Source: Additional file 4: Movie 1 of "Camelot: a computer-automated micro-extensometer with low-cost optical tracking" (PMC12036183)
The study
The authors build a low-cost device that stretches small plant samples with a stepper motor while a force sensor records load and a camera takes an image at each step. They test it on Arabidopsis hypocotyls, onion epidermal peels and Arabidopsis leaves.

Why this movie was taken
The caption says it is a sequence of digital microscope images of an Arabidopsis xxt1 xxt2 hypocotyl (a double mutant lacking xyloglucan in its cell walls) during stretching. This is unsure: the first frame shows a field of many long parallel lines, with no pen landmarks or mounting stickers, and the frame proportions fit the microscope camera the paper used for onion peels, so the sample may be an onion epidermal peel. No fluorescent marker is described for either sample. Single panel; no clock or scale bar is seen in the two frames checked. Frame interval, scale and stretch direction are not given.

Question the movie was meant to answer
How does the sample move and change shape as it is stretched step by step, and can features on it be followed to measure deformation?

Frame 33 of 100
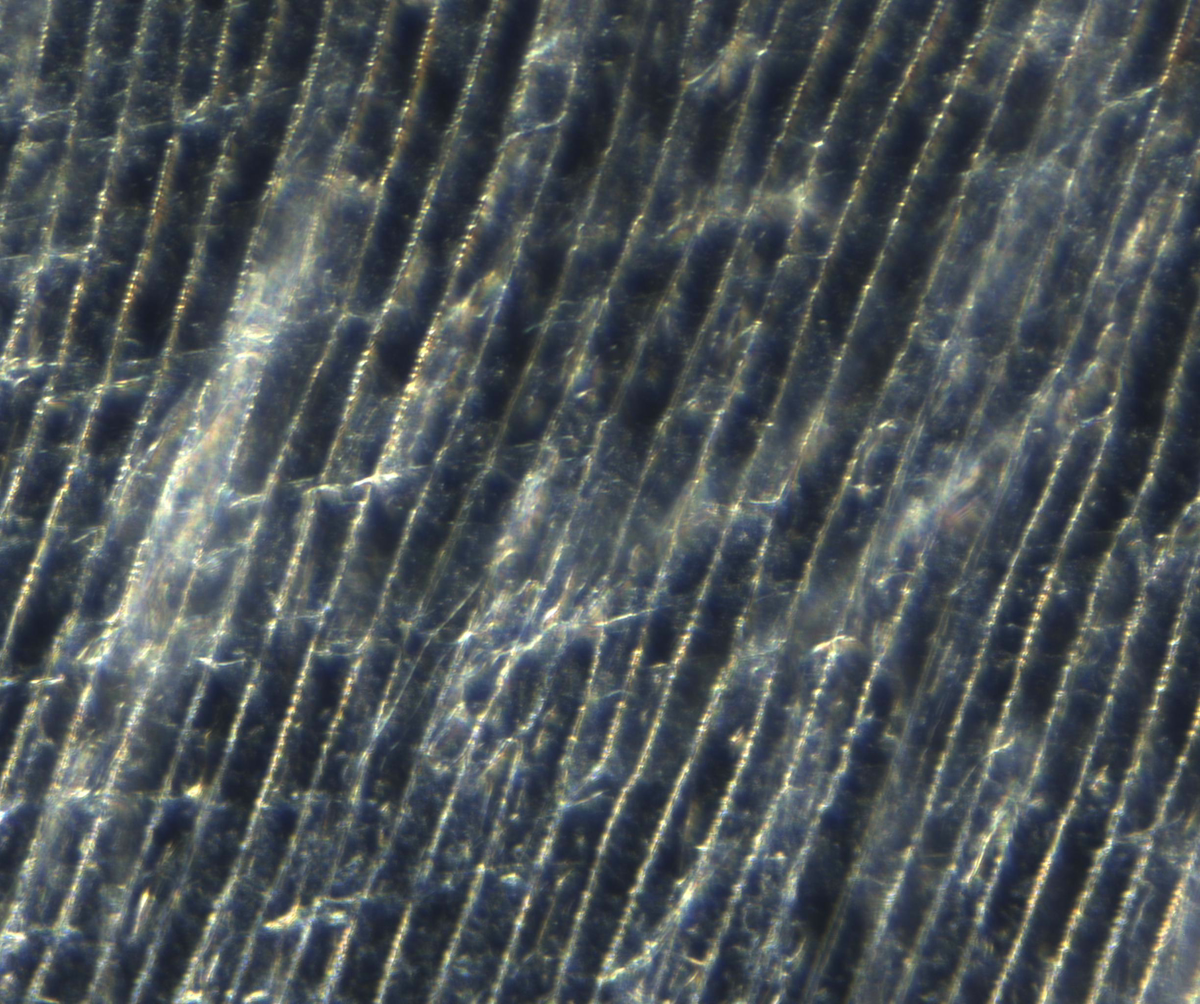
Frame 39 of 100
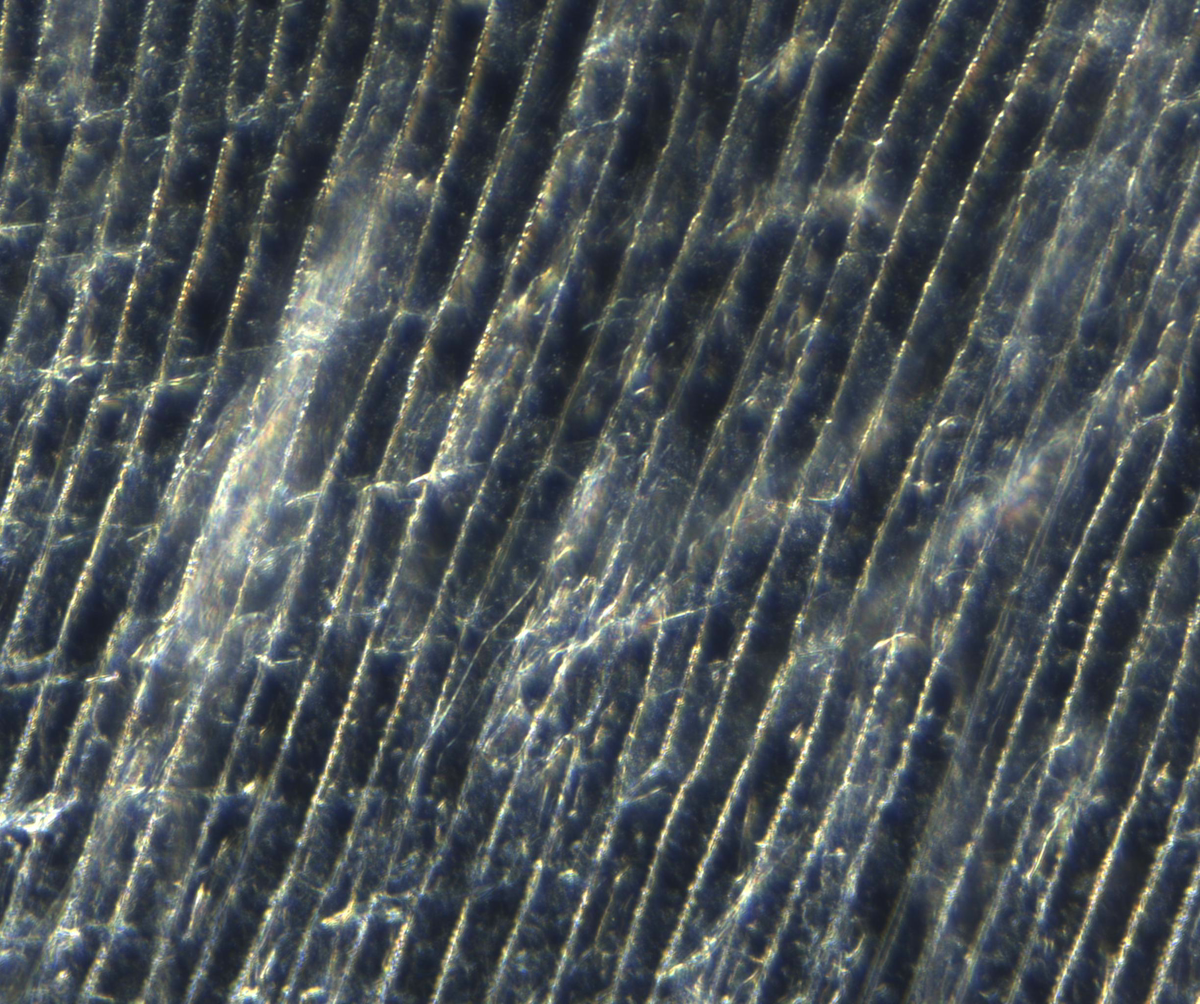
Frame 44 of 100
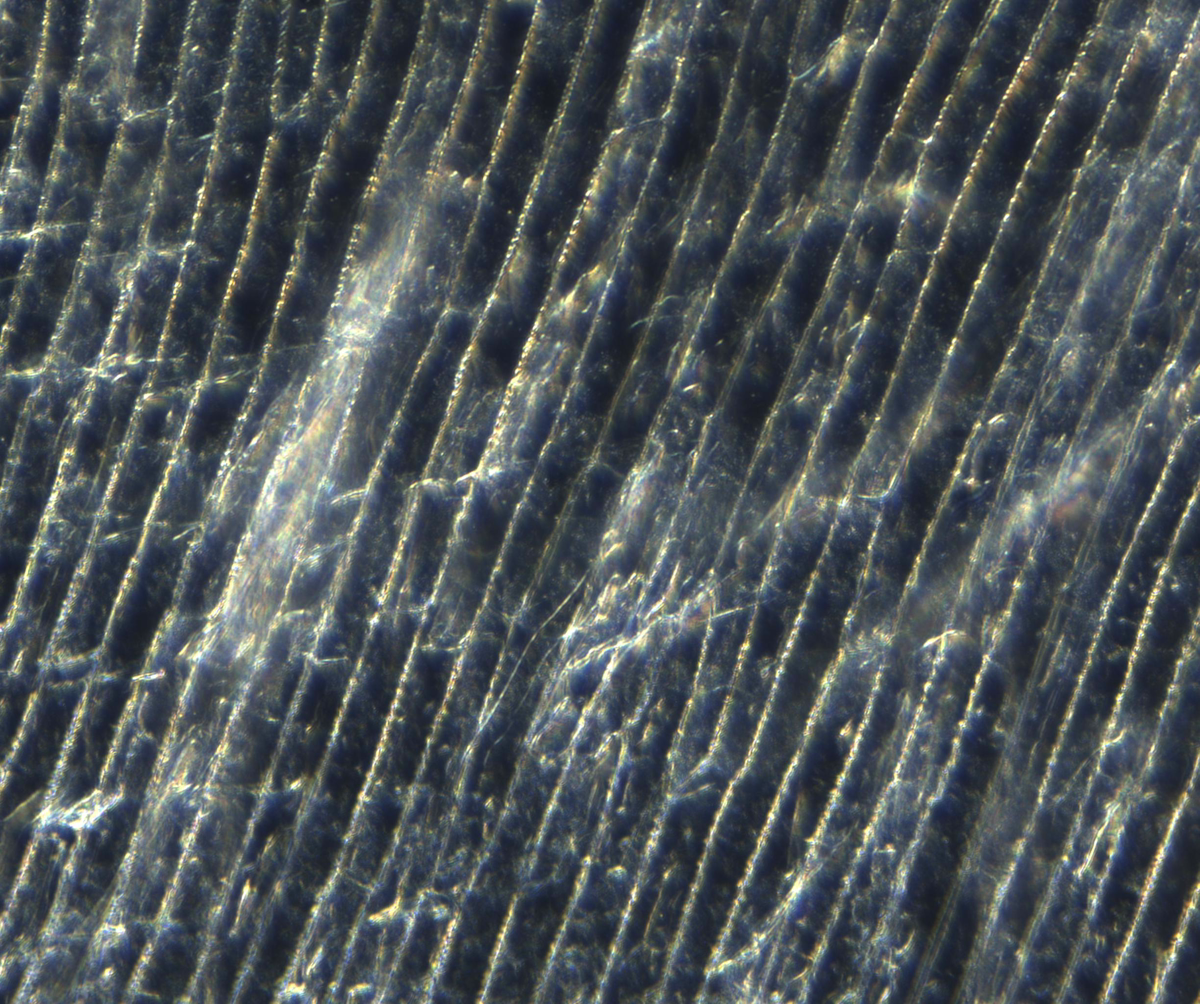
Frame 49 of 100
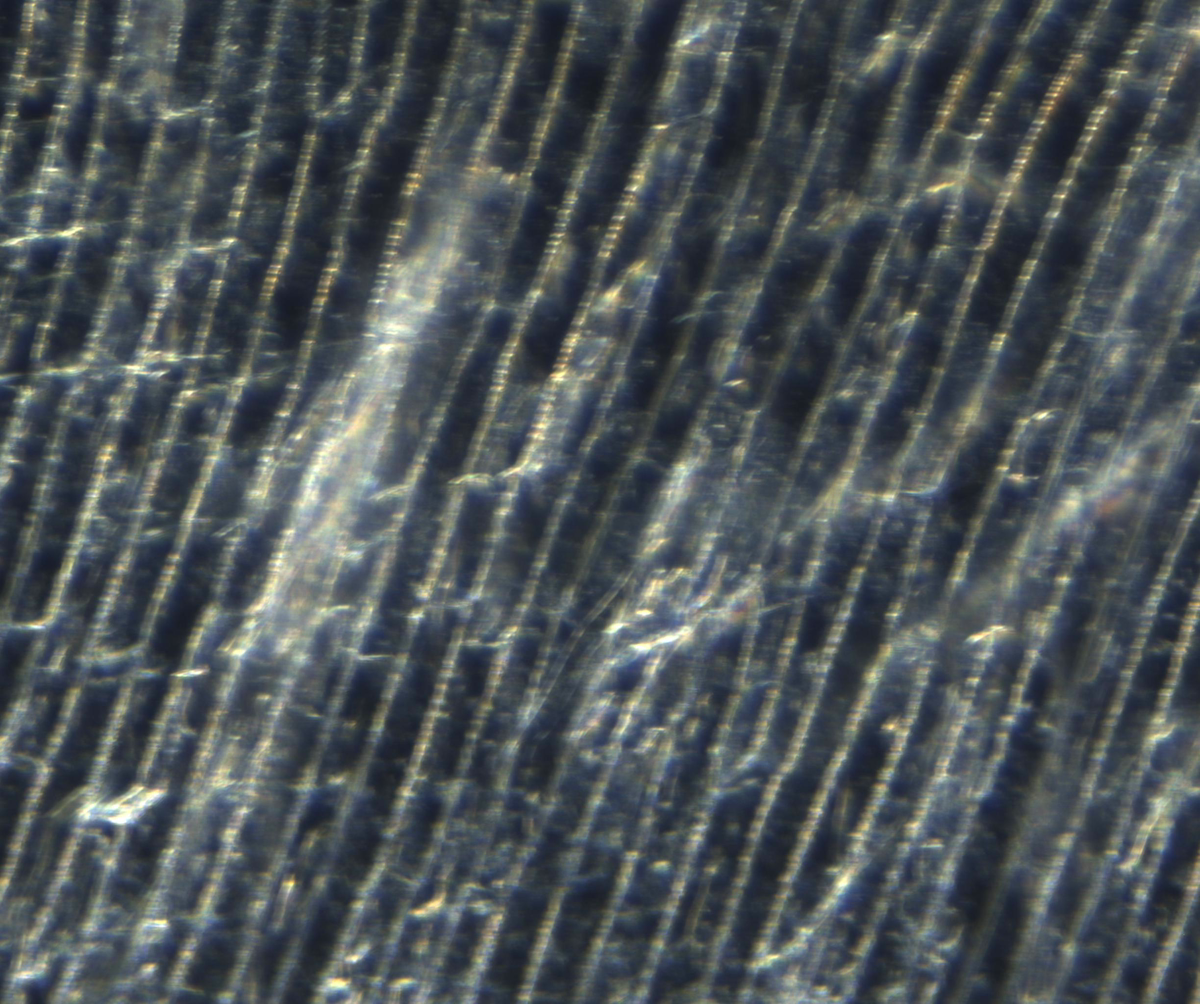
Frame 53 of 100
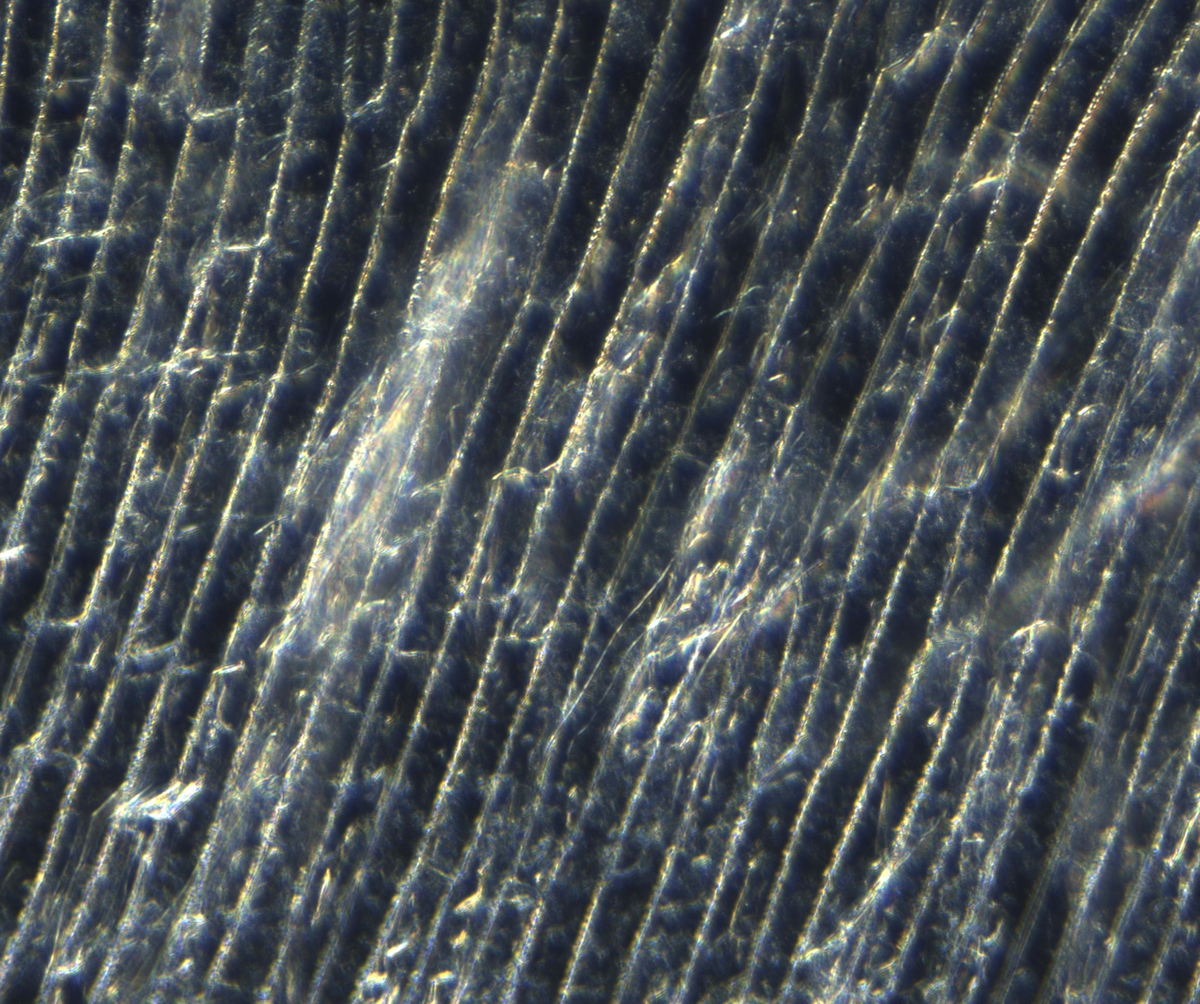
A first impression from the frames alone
Strain gathers in a few files about thirty frames before the tear is obvious there. Seen: widening is fairly even at first, slightly greater toward one end of the files by frames 33-39, nearly twofold by 44-49 and roughly threefold by 57-61. By 57-61 most of it falls across a few files (about 4% by my landmark estimate). The dark wedge enters beside these files at 66 and is a clear notch by 70. Inference: either a weak group of cell faces was yielding, or a tear outside the view was already approaching. In both cases the strain pattern foretells the place of failure while the average stretch still looks unremarkable, so natural wall landmarks could serve as an early warning of failure.

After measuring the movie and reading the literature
Stretch concentrates ahead of an approaching tear
In one sheet of plant skin pulled apart across its cell rows, stretch clearly builds up at one edge of the view about 8–13 frames before a tear enters there, but it does not mark out in advance which rows will tear until the last few frames.

What cannot be tested comes first: this is one movie with one tear, no wide view, no force record and no second onion sample. Where the tear began, and why, is inference.

The sheet of long parallel cell files is pulled across the files and finally rips along them. The first reader saw widening gather at one end of certain files and read it as a forecast of failure about thirty frames ahead. The gathering is real; most of the forecast is not.

I tracked wall texture through the sharp frames. The method recovered a planted uniform stretch and hot strip and gave no strain from blur. Until frame 44 the later notch end strains 1.3–1.44 times faster than the far end, a level unchanged since frame 15 and not separable from even strain in 3 of 5 windows. At 44–48 the ratio is 2.0 with a wide interval. From 48–53 it is 3.0 and holds in 10 of 10 columns, rising to 4.9 by 58–63. The tear's dark corner is measurable at frame 61, not 66, so the secure lead is about 8–13 frames.

Narrowing to particular files is later still. In the same rows, notch columns were at most about 1.2 times the others from 22 to 53, then 1.49 and 2.38. Along five points of the mapped tear path, the path's own strip led its row in 1 of 35 cases from 22 to 58, then in 3 of 5 at 58–63 and 4 of 5 at 63–68. By frame 44, 11 of 91 patches had strained as much as the notch site, and none lay on the path. The reader's own refutation test, strain gathering as often where nothing tears, is thus largely met for the early frames.

A tear arriving from off screen fits best. The halves near the top swing apart about the notch while the far end stays still, and the left flank relaxes. Against this, the right flank relaxes only after the gap is visible, and the path patches were mildly above the field median beforehand, 3 of 3, so some guiding weakness remains possible. My path was mapped by eye from tracked neighbours.

The paper does not report this. Its onion results are junction distances and force curves, and its one cell strain map is of a leaf before rupture. The nearest work opened, on meniscus, already shows strain concentrating at crack tips with unloaded flanks; onion peels have been torn before. What remains is an ordinary mechanical effect seen in one unmarked peel. A low-power view with a deliberate edge nick and force record would settle the origin.

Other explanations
1. Weak files yield first and the tear starts in them. About 15%. For: 3 of 3 path patches above the field median at 34→44, and high ranks at y130 in 28–44. Against: the path bin led its row in only 1 of 35 row-windows from 22 to 58; 11 of 91 patches as strained or more did not lie on the path; a left strip at x140, y330–450 reached 8.0% by frame 63 against 4.3% at x380 and lies off the path. My earlier wording that the lower path was among the least strained is withdrawn: it held for a 100-px column at x350, but the bin centred on the path ranked 5, 2 and 9 of 12 in 28–44.

2. Oblique pull or uneven clamping makes the gradient and the tear follows. About 8% alone. It may explain the unchanging 1.3–1.44 bias before 44, which is itself not secure. It does not predict the late narrowing.

3. Tilt, flattening or focus change. About 2%. Blur alone gave about zero strain. Curling at the dark edge makes values after about 60 less exact, and values from 63 at the hinge include the gap opening itself.

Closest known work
Nearest opened: PMC6281910 (passages), cracked knee meniscus strips in tension with image correlation. Same: strain concentrates near the crack tip, cut flanks carry less strain, mottled field set early. Different: animal tissue, deliberate crack, no cell files. Left as new: only that unmarked onion wall texture shows the same kind of field before a natural tear enters view, in one sample.

PMC9145195 (passages): onion epidermal peels stretched both ways to rupture (transverse rupture 48.7% strain), tearing experiments mentioned. Same tissue and loading; no strain field ahead of a tear in the passages read.

PMC7350170 (passages): leaves pulled under a digital microscope, crack paths related to veins. Whole leaves; no local strain map in the passages read.

PMC8999918 (search result only): crack-tip detection by image correlation in a synthetic fibre composite.

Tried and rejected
- Fitting A + K/sqrt(y+d) for an off-screen tip: d ran −12 to 84 px with no coherent approach.
- Flank unloading as a clean two-sided signature: shown on the left only before tear entry.
- "Lower path least strained beforehand": not robust to bin position, withdrawn.
- A bias before frame 44 as a firm result: the interval includes 1 in 3 of 5 windows.
- Tracking before frame 15 (29–46% failed) and after 73 (41–77% failed); one value at x150, 73–77 is an artefact.
- First synthetic test stopped on a missing value, rerun in a check. Opening Movie 2 refused.

